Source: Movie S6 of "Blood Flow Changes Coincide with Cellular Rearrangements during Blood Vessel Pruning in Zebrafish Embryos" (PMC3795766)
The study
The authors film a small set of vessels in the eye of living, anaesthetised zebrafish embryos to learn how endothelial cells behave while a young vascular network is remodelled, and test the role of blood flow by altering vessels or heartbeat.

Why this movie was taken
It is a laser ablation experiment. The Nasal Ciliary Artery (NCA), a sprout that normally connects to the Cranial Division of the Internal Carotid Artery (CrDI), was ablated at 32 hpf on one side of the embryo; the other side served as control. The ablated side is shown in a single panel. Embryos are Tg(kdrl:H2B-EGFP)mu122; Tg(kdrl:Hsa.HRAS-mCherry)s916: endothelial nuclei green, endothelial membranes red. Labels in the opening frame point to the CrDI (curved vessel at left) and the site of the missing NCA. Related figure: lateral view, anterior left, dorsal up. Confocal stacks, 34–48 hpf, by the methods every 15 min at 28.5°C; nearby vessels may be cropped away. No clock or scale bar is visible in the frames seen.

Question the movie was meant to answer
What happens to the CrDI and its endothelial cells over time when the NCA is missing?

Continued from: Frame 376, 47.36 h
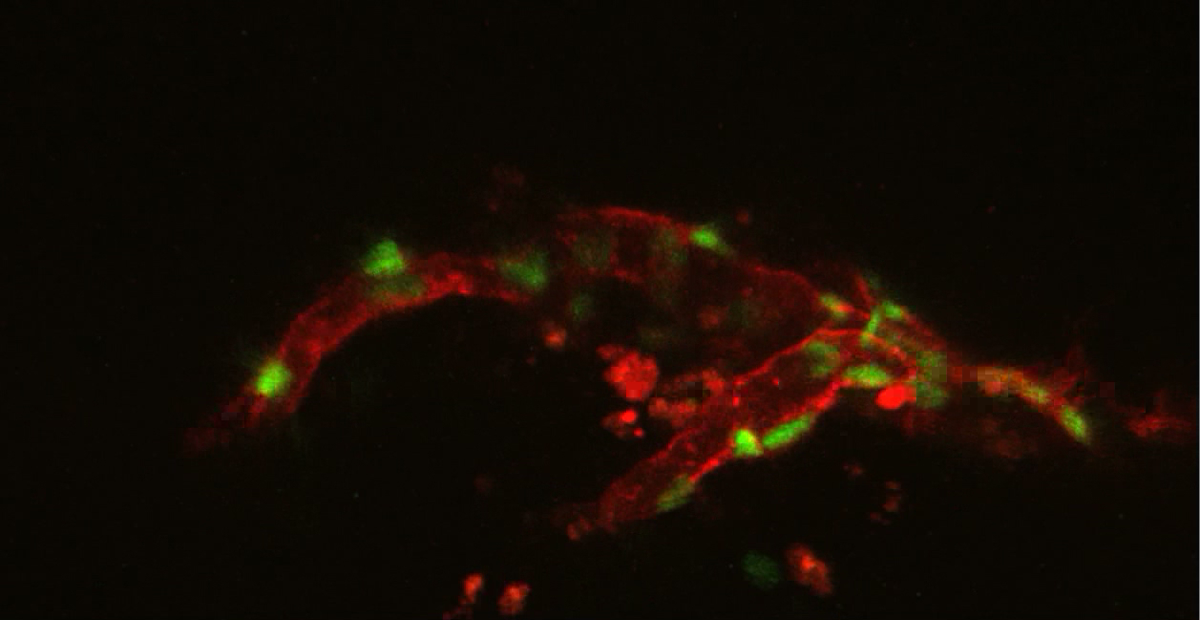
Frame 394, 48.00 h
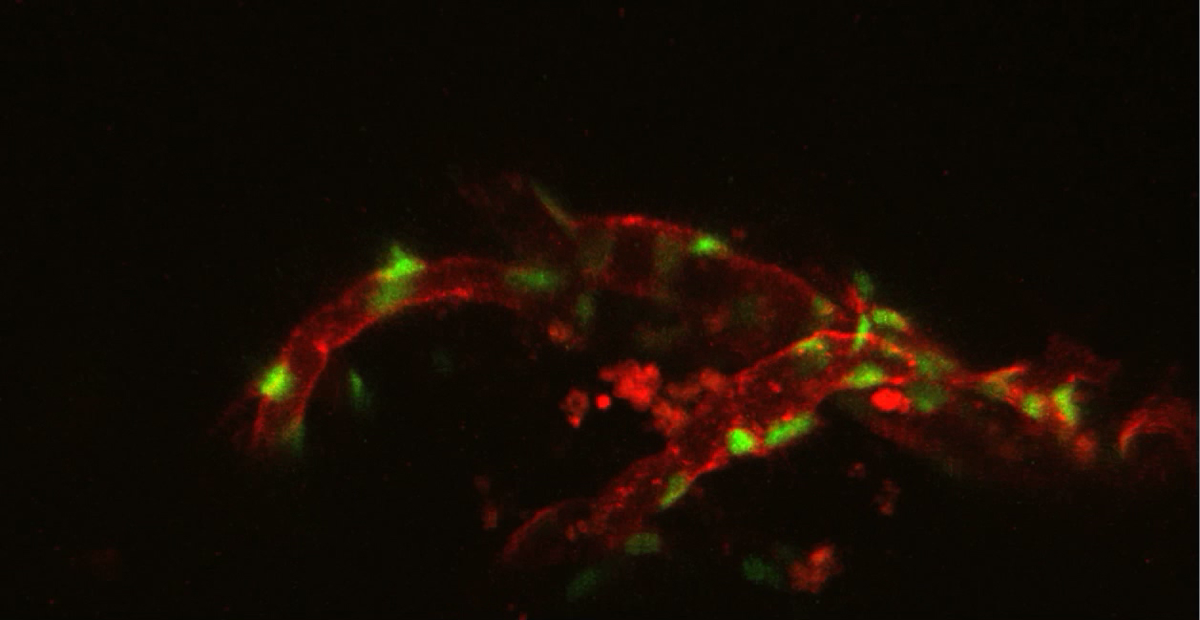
The CrDI reaches 48 hpf, sixteen hours after ablation, without pruning, though as a thinner artery. One step restores two clear walls and a dim lumen from the arch into the lower limb, so the earlier filling and fading were not complete collapse. The arch is nevertheless about 40% narrower than at 40 h, while the limb is not consistently slimmer and nuclei remain along the wall. Cells stretching along the tube or reduced flow could produce this; in other zebrafish embryos, lowering flow with the anaesthetic tricaine narrows arteries (PMC11632009). The anterior arch nucleus becomes pointed over its neighbour, while the posterior one flattens along the vessel. A bright membrane line now crosses the limb, perhaps a cell border.

The ventral channel appears longer, with a curved anteroventral edge and two additional nuclei nearby. Because nuclei also appear beside the limb and dorsally at this step, a depth shift is likelier than sudden growth. The puncta and softer walls fit a face-on view. Compact mCherry-rich bodies still rearrange nearby, identity unproven.

No NCA has visibly regrown. Persistence of the CrDI supports the idea that the NCA connection is needed for pruning, probably by diverting flow, but neither flow nor the control side is shown.

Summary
The CrDI is an artery whose endothelial cells share a wall around a lumen. In zebrafish eye and trunk vessels, a sprout fusing with an existing vessel splits it into segments with different flow, one of which regresses (PMC4401649). Here the NCA was removed at 32 hpf, so that connection was missing.

From 34 to 48 h the CrDI stays a continuous tube. Its endothelial cells rearrange within the wall: arch nuclei overlap at 38.0 h, separate by 41.2 h, and overlap again from 43.4 h. Some shifts exceed the shared drift, suggesting migration. No clear division or death occurs in the wall. Lumen filling and limb fading (39.2, 43.0, 46.9–47.4 h) reversed, so they were not complete collapse. The arch does narrow, by about 40% between 40 and 46–48 h, mostly after 41 h, while the limb shows no steady change. It slims without emptying.

Meanwhile the posterior endothelium reorganises: a process extends ventrally from 36.6 h, and a two-walled channel is visible by 45.6–48 h. The movie holds only 31 distinct stacks, one of them shown twice near 44.3–45.1 h. Spread over 14 h they are about 27 min apart; at the stated 15 min they would cover under 8 h, so all ages here are approximate.

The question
Without the NCA, the CrDI persists: its walls still enclose a dim lumen, and endothelial nuclei still line it at the end, nominally sixteen hours after ablation. Its cells shift, slide and form a thinner arch but do not visibly empty the segment. In another movie of the study (S5), with the NCA present, its flow begins at 2.5 h, CrDI flow is weaker by 3.75 h and the CrDI has separated from the NCA junction by about 6 h. Even a movie under 8 h long would therefore have covered that window. The 34.0, 38.0, 41.7 and 48.0 h frames show this best.

The movie answers clearly what happens to the vessel, but only partly what its cells do, because nuclei overlap and leave the imaged depth. It cannot show why: flow is unlabelled, the control side is absent, and only one embryo is seen. That the NCA is needed for pruning, probably by diverting flow, fits but remains an inference. Later pruning is untested.

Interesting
1. A ventral endothelial channel takes shape from a junctional process (36.6–48 h). It runs from the probable primordial midbrain channel over the eye, so it may be the dorsal ciliary vein, whose forward extension normally makes the NCA (PMC5405983), remodelling or resprouting after ablation. It does not reach the CrDI. I am fairly confident of the two-walled form, less so of its identity or perfusion. Microangiography, labelled blood cells and later imaging of the ablated side would test this.

2. Deformable mCherry-rich bodies move, fragment and gather near the channel, forming a large cluster by 48 h; one histone-positive nucleus nearby appeared to break up before 46.9 h. Phagocytes may be clearing endothelial debris, from ablation or local death. My confidence is low to moderate. A macrophage reporter, a live apoptosis sensor and a sham-ablated control would separate these.

3. The CrDI keeps its cells and continuity while its arch narrows, and its cells change position along the wall, most clearly the anterior arch nucleus at 42.5–43.0 h and the posterior one at 45.6 h. Narrowing and pruning may therefore be separable. Cells stretching along the tube could thin it, or reduced flow could: tricaine, which lowers flow, narrows zebrafish arteries (PMC11632009). I am fairly confident of the narrowing and unsure of its cause. Measuring flow and diameter together, three-dimensional tracking and an unablated side under the same anaesthetic would test it.

